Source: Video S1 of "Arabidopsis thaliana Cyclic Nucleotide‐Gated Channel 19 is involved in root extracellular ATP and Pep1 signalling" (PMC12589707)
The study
The authors work on Arabidopsis thaliana roots and ask whether a plasma membrane channel subunit, CNGC19, takes part in signalling by extracellular ATP, a molecule released by damaged cells. They compare wild-type roots with a cngc19-1 insertion mutant, using a calcium reporter and gene expression measurements.

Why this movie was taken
It is the representative wild-type (Col-0) root given ATP; companion movies show the mutant and control solutions. The root expresses cytosolic GCaMP3 under the 35S promoter (green, single-wavelength intensity, brighter when cytosolic free calcium rises). Single panel, fluorescence microscopy, with the root tip pointing down. Images were taken every 5 s for 300 s (61 frames). 1 µl of 0.3 mM ATP was added directly to the root tip at 50 s, about frame 11. There is no printed clock or scale bar; the paper analyses roughly the last 2.5 mm of the root. Adding the drop could itself move the root or change focus.

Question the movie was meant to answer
Does cytosolic calcium in a wild-type root change after ATP is added, and if so, when and where along the root?

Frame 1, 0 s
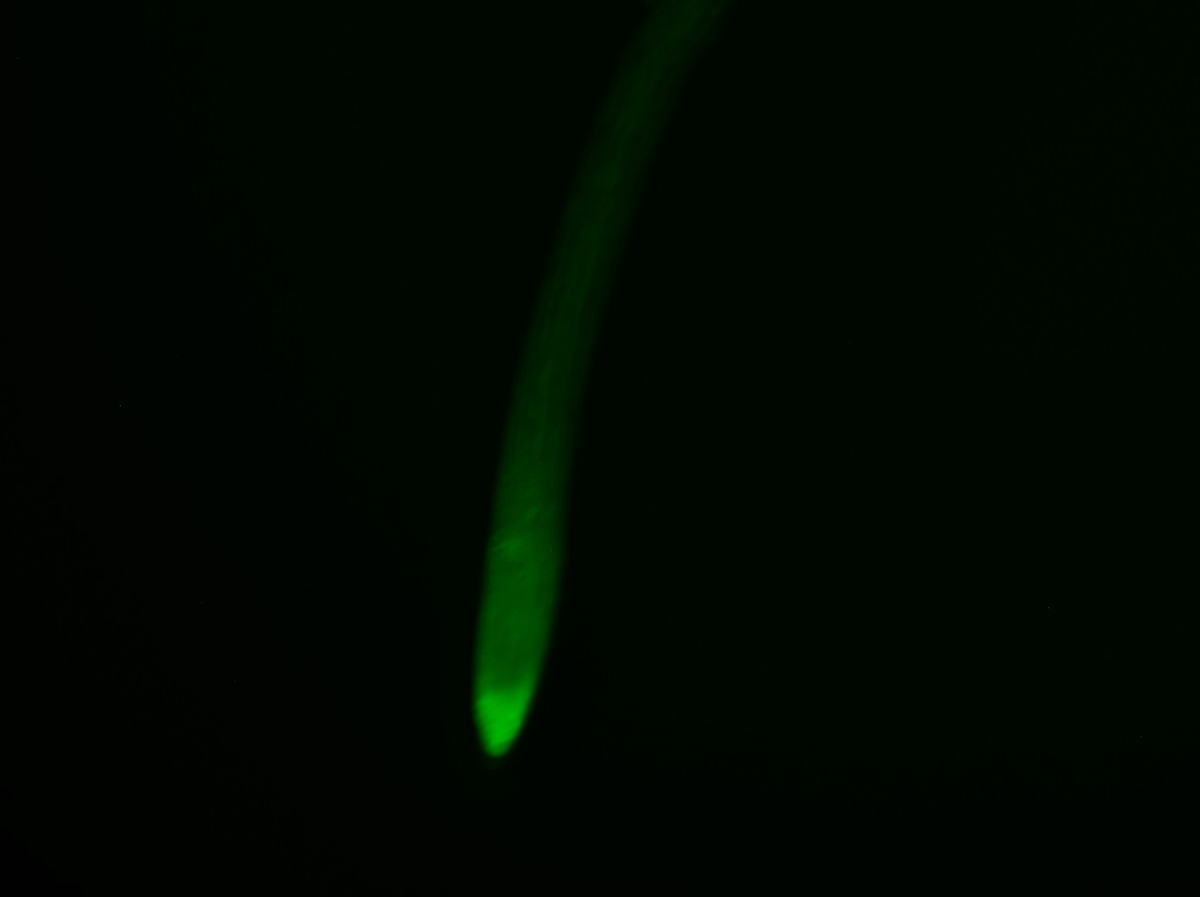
The Arabidopsis root is at rest, before any ATP, and its cells are presumably holding cytosolic free calcium low. In plant cells generally, pumps and exchangers keep it near 100 nM, against far higher levels in the wall and vacuole, so opening channels lets calcium rush in. Damaged cells leak ATP, which neighbouring cells sense outside the plasma membrane, in Arabidopsis through receptor kinases such as P2K1 (DORN1). The experiment imitates that leak at the tip of an intact root; which channels carry the calcium, and whether CNGC19 is among them, needs the mutant comparison.

GCaMP3 already shines strongly in the cap and extreme tip, moderately in the small, dividing cells of the meristem behind it, and weakly in the elongating and older cells toward the shoot. This gradient need not mean that the tip has more calcium. A single-wavelength reporter also brightens with more protein or cytoplasm per volume, and older cells hold only a thin cytoplasmic layer around a large vacuole; uneven 35S expression probably adds to it. The useful measure is therefore each region's change from its own baseline. One frame cannot show whether that baseline is steady.

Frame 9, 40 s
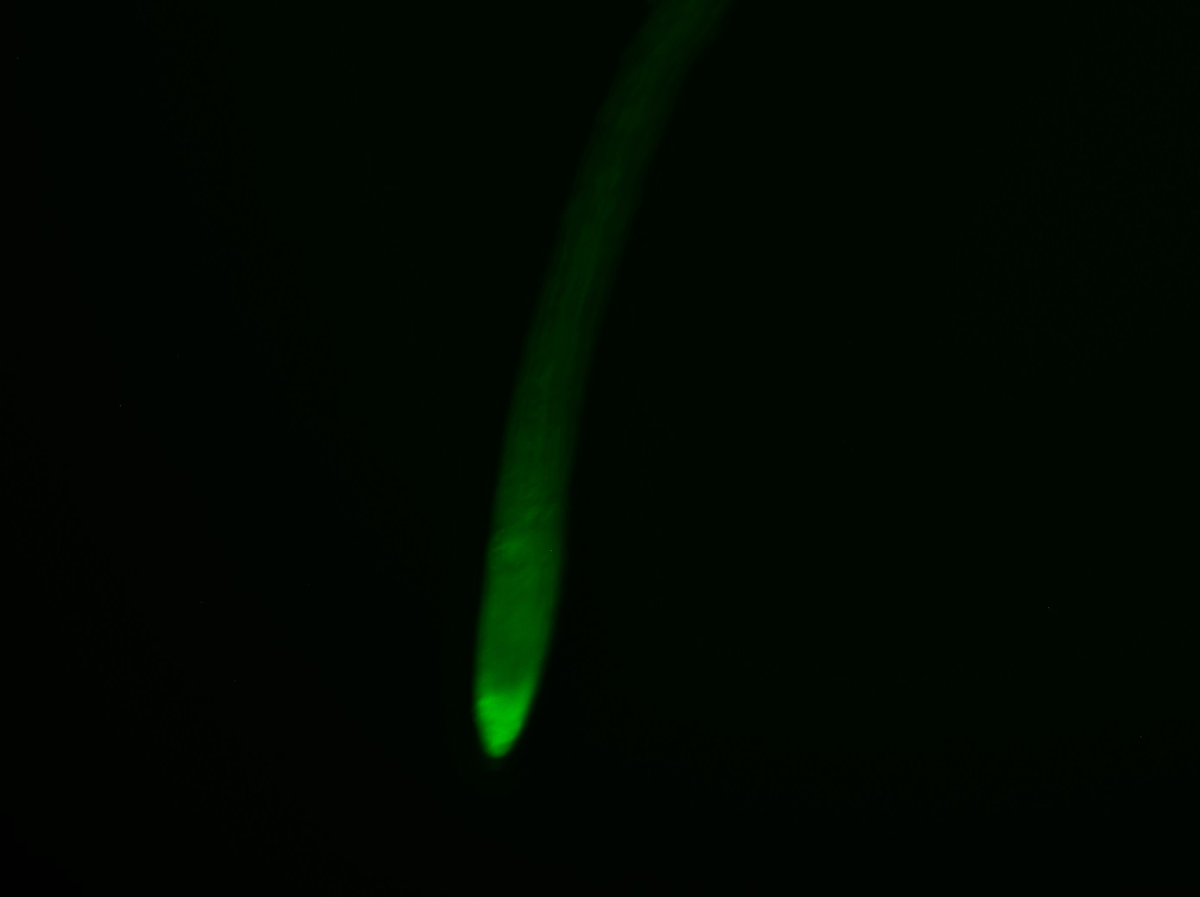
The unstimulated root holds its cytosolic calcium steady: through 40 s GCaMP3 keeps the same brightness in the cap, meristem and older cells, with no flash or travelling wave. This answers the question left open at 0 s, since each region now has a stable baseline against which to judge its response to ATP. At rest, leak into the cytosol is presumably balanced by calcium pumps and exchangers, though a flat signal cannot show how fast calcium is cycling.

The bright cap also stays bright. A spontaneous calcium rise would usually fade or spread within tens of seconds, so the steady contrast fits a lasting difference in reporter amount or cytoplasm, although a sustained calcium difference remains possible. Small changes confined to single cells could be missed at this magnification. The root has not moved or lost focus either, so a shift coinciding with the drop at 50 s should be recognisable.

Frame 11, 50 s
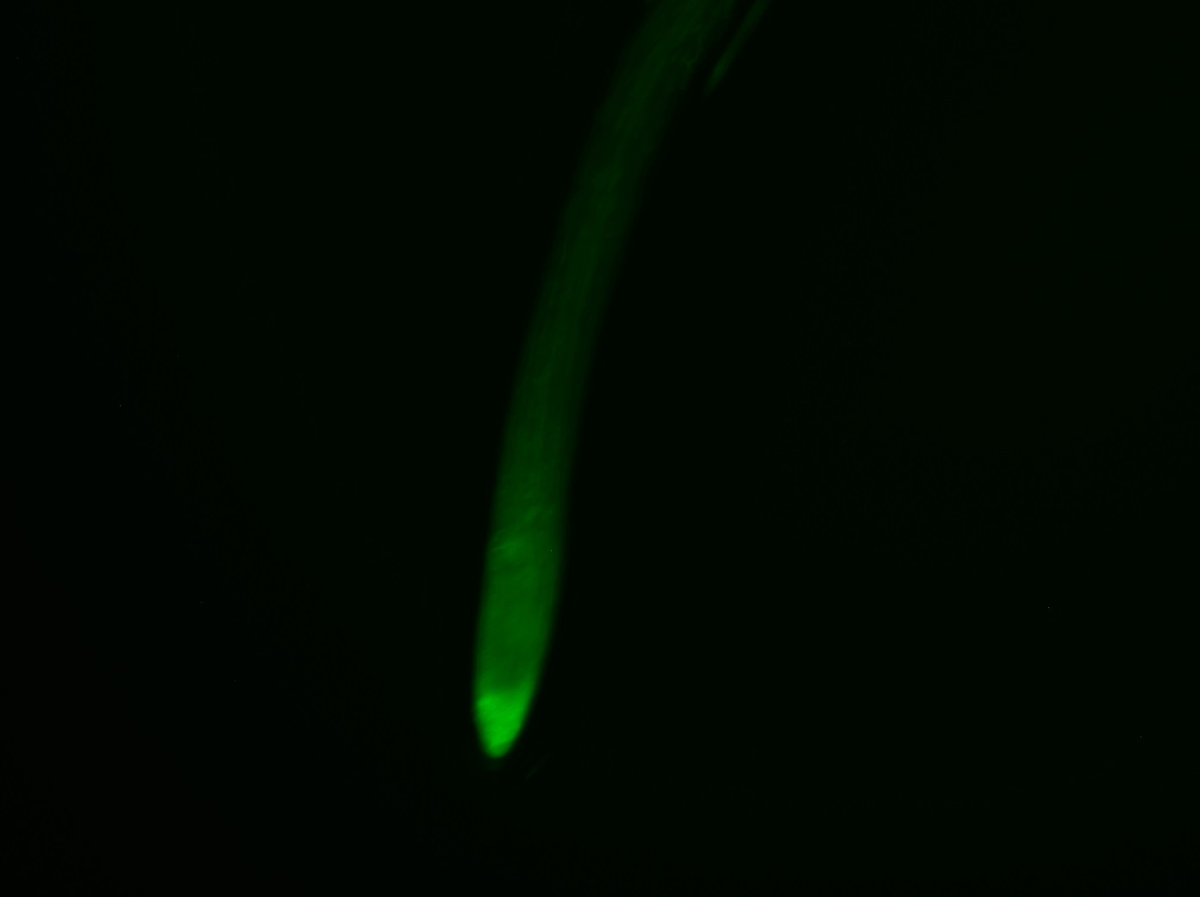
The root's cells have not yet raised cytosolic calcium: at 50 s GCaMP3 in the cap, meristem and elongating cells still matches each region's own baseline. The solution is probably arriving just now, because the older part of the root suddenly looks broader and gains a faint companion streak within one 5 s step, most likely light bent or reflected by the drop or pipette, so brightness there should not be read as calcium.

No response in this frame is expected, since it may have been taken within a second or so of the addition, or even just before it. ATP must first diffuse through the liquid film and cell wall, reach its receptors and lead to channel opening before enough calcium enters to brighten the reporter. Touch also raises calcium within seconds in Arabidopsis roots, so an early rise at the tip could be partly mechanical; the control-solution movie is needed to separate the two. The tip has stayed in place and in focus, so its baseline still holds.

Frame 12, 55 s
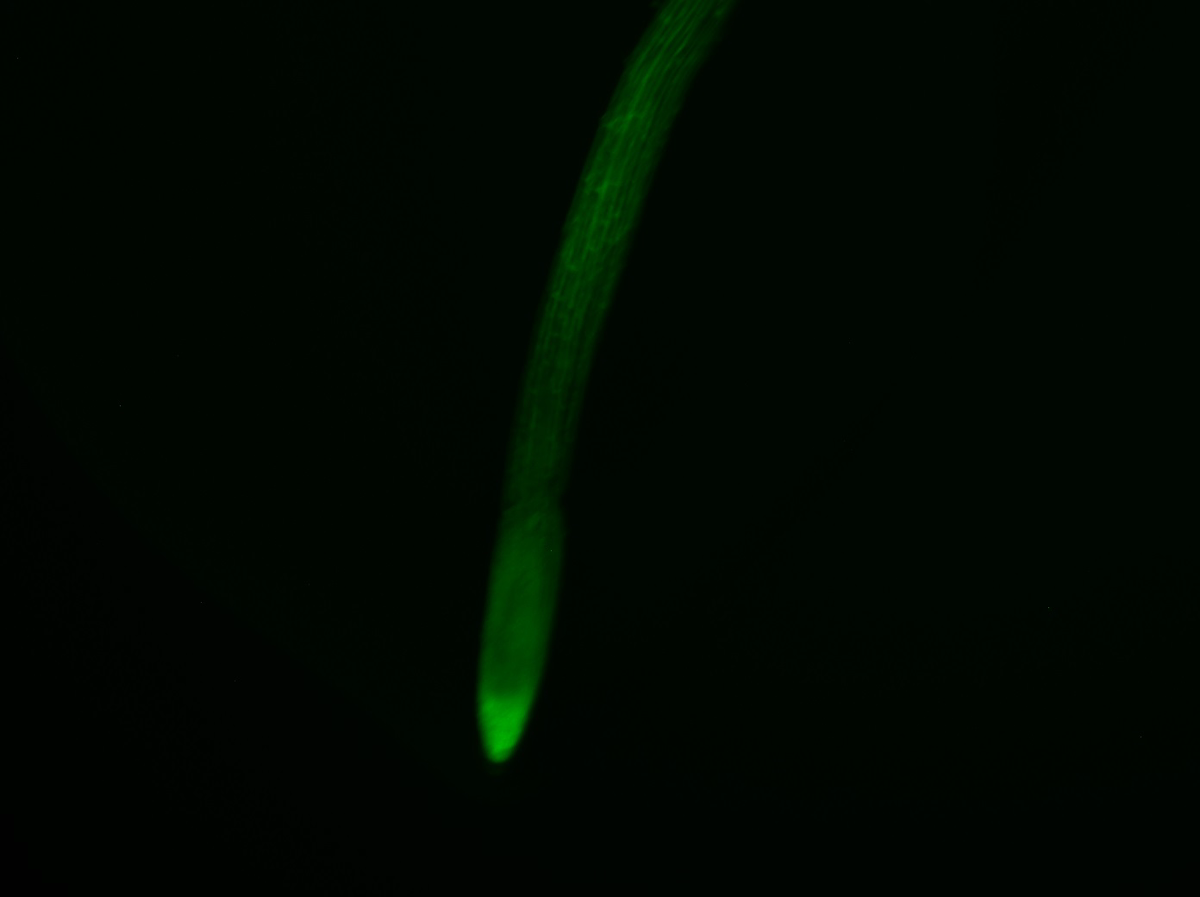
The older cells behind the elongation zone now probably hold more cytosolic calcium. Within 5 s GCaMP3 has brightened two- to threefold across the root's width there, fading toward the elongation zone, and the long cell files have become distinct as the reporter outlines thin cytoplasm around dark vacuoles. The tip, where ATP was applied, shows no rise. Instead, the meristem dims by about a fifth and the early elongation zone by a third, most likely because the liquid changes how light leaves the tissue: in the companion wild-type root given only control solution, the drop also dims the tip in one step. A small calcium rise in the tip could therefore be hidden.

A rise this fast and far from the tip fits touch or wetting, which can open mechanically sensitive calcium channels, better than a signal travelling up from the tip. The drop may also have spread along the root and carried ATP to these cells directly. Some of the gain is optical: this region has come into sharper focus, with the outline stepping abruptly above the meristem, probably at the drop's edge. If calcium did rise, the signal should decay over the following frames; a purely optical change should persist.

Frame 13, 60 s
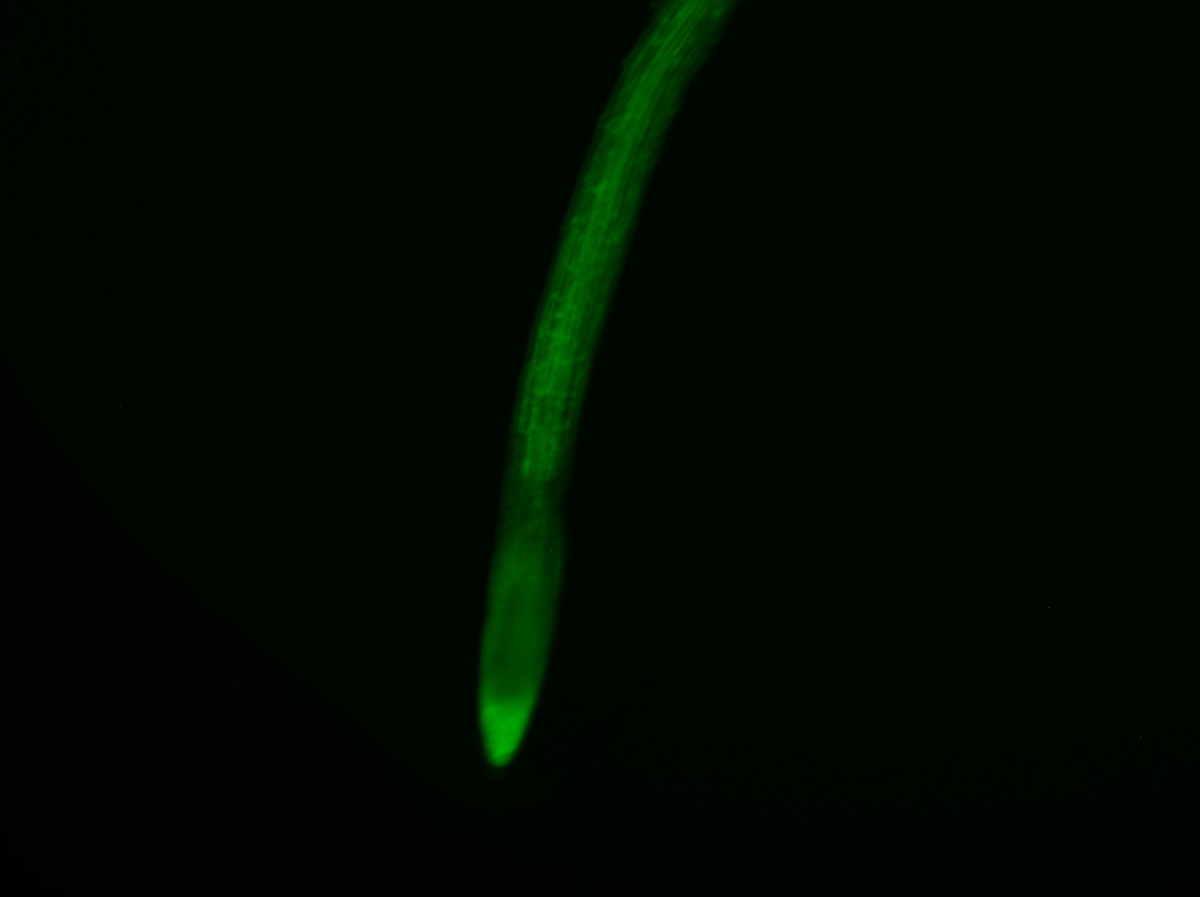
Cytosolic calcium is now very probably rising in the elongating cells. GCaMP3, faint there at 55 s, brightens strongly along the elongation zone, so the region of high signal has reached tipward to just above the meristem. The root's outline barely changes, and the brightening stops abruptly across the inner cell files, apparently at cell ends, which supports calcium entry over the mainly optical change considered at 55 s. The older cells stay bright, while the cap and meristem still show no clear rise.

If the view spans about 2.5 mm, the front advanced roughly 0.5 mm in 5 s. That is too fast for ATP diffusing from a point through still liquid, but a spreading drop could deliver it, or older cells could relay a signal tipward. Equally, neighbouring regions may simply respond with different delays. The sharp lower limit suggests that meristem cells respond later or less. ATP receptor signalling is plausible, but touch remains an alternative.

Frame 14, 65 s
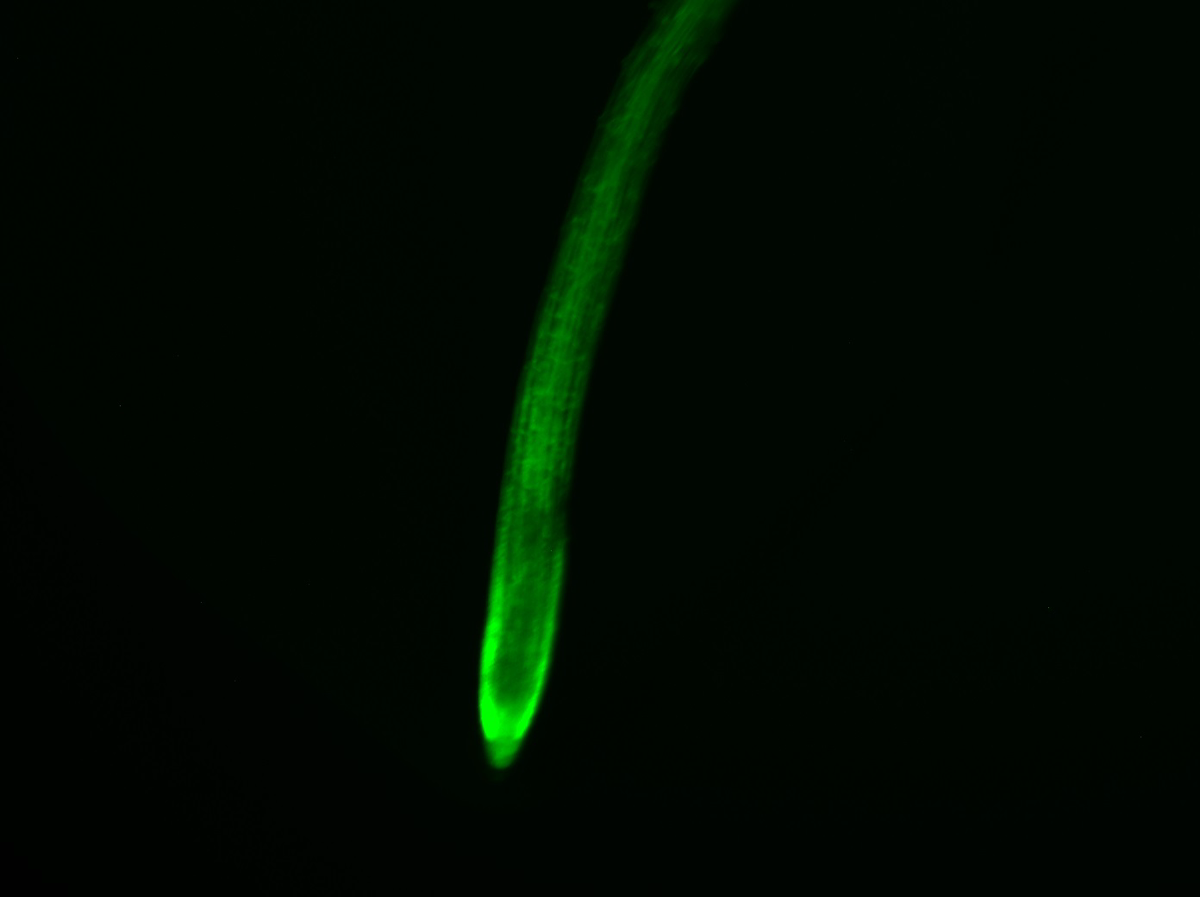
Cytosolic calcium now rises steeply around the root tip, about 15 s after the addition. GCaMP3 brightens several-fold in 5 s along both flanks of the meristem and down into the cap, most likely in the epidermis and lateral root cap. This supports the 60 s suggestion that the meristem responds later, but not that it necessarily responds less. The flanks look saturated, so the peak may be underestimated.

The outer cells meet ATP first, so receptor-triggered calcium entry there is plausible, although touch could act on the same layer. The core brightens only modestly: ATP or a relayed signal may not have reached it yet, or its cells may respond weakly. The edges also sharpen, and light passes through more of the outer layer there, which exaggerates the contrast.

The extreme cap tip does not brighten and looks slightly dimmer. GCaMP3 in the older cells has begun to fade, as expected if their calcium is being cleared.

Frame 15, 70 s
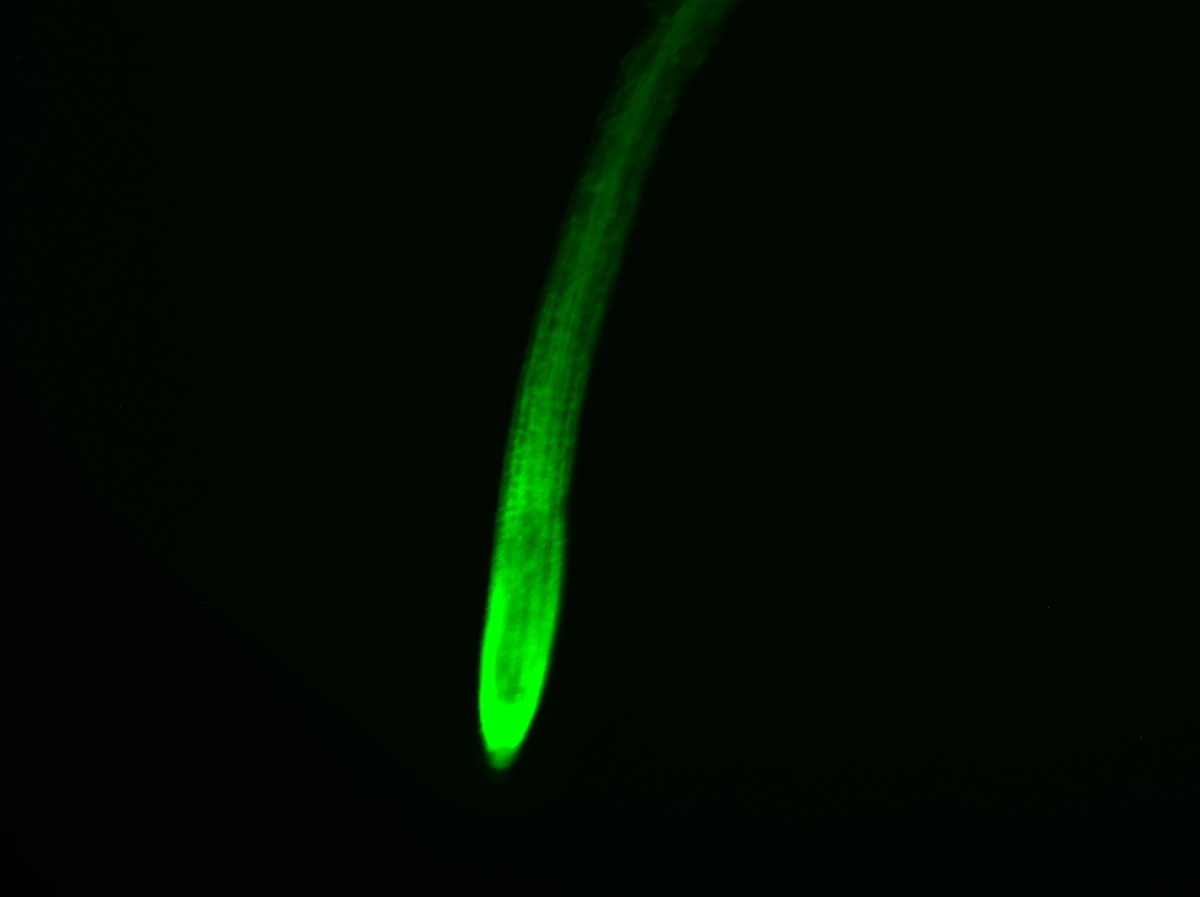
The calcium rise now engages most of the root tip. GCaMP3 brightens from the outer layers into the meristem's inner files, and the dim stretch between meristem and elongation zone fills in within 5 s, joining the two responding regions. The 65 s note's weak core response was therefore at least partly a delay. ATP may be penetrating the walls, or outer cells may be relaying the signal inward. However, light from responding epidermis above the core would also brighten it, so inner-cell entry is not proven. A dimmer pocket remains just behind the cap, while the cap and flanks are saturated, hiding any further rise there. The extreme cap tip still responds little.

Older cells keep fading as the tip brightens, so their earlier gain was probably mostly a calcium transient, now being cleared by pumps and exchangers. The opposite trends also argue against a uniform change in illumination. Receptor-driven entry fits the continued rise at the tip, but touch still needs the control movie.

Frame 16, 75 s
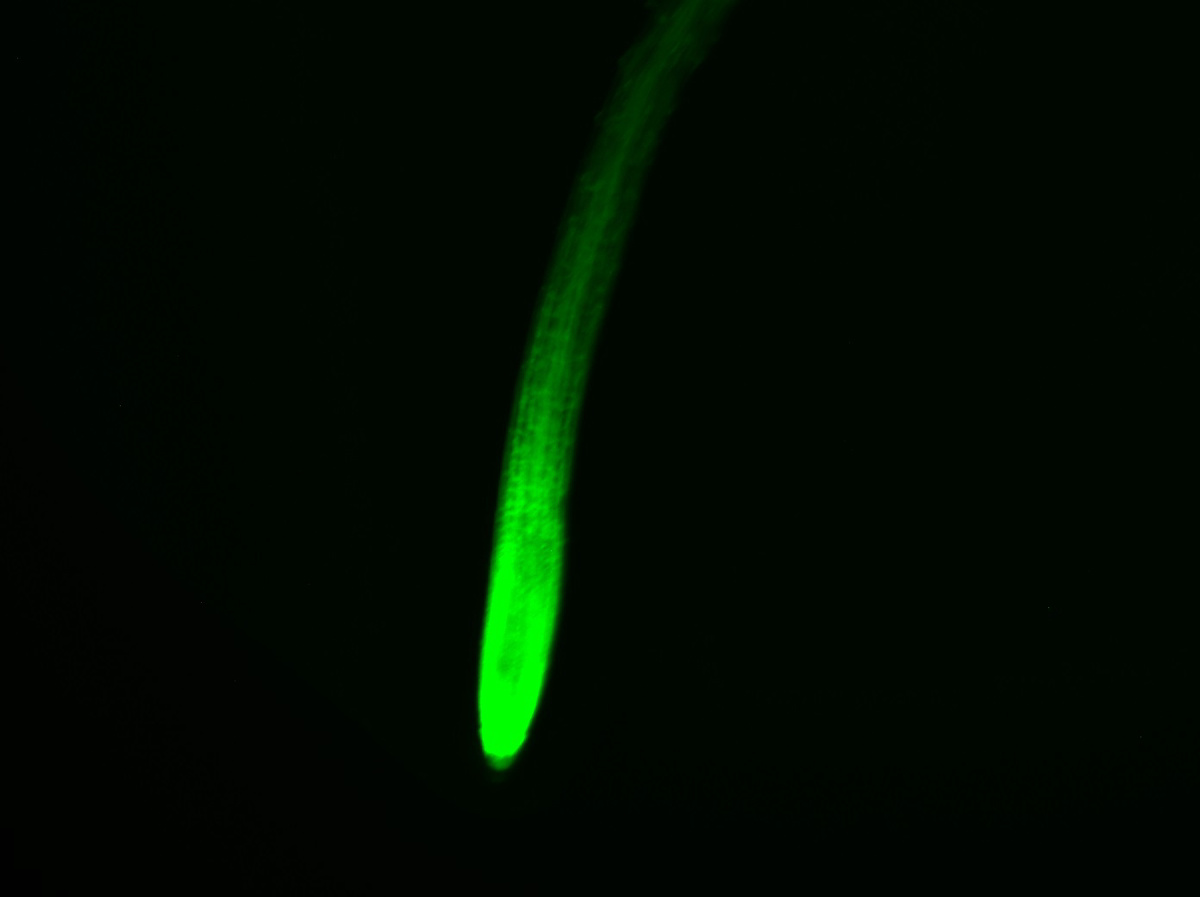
The root tip is still raising cytosolic calcium 25 s after the addition, and the strong response now spreads shootward. Saturated GCaMP3 extends farther up both flanks of the meristem, and cells up to the start of the elongation zone brighten. If the view spans 2.5 mm, the bright edge advances roughly 25-30 µm/s, much slower than the earlier tipward front. That edge marks where brightness crosses a threshold, so it could be a relayed signal, spreading ATP or graded delays. One flank leads the other, perhaps because the solution reached it first.

The dim pocket behind the cap shrinks as its cells brighten, though overlying epidermis could contribute. The responding cap also reaches slightly closer to its extreme tip, so weak signal there was partly delay.

Older cells dim a little further, as expected if pumps are clearing calcium from the first, brief rise. This later, stronger phase at the tip probably reflects ATP receptor signalling, but excluding touch still requires the control.

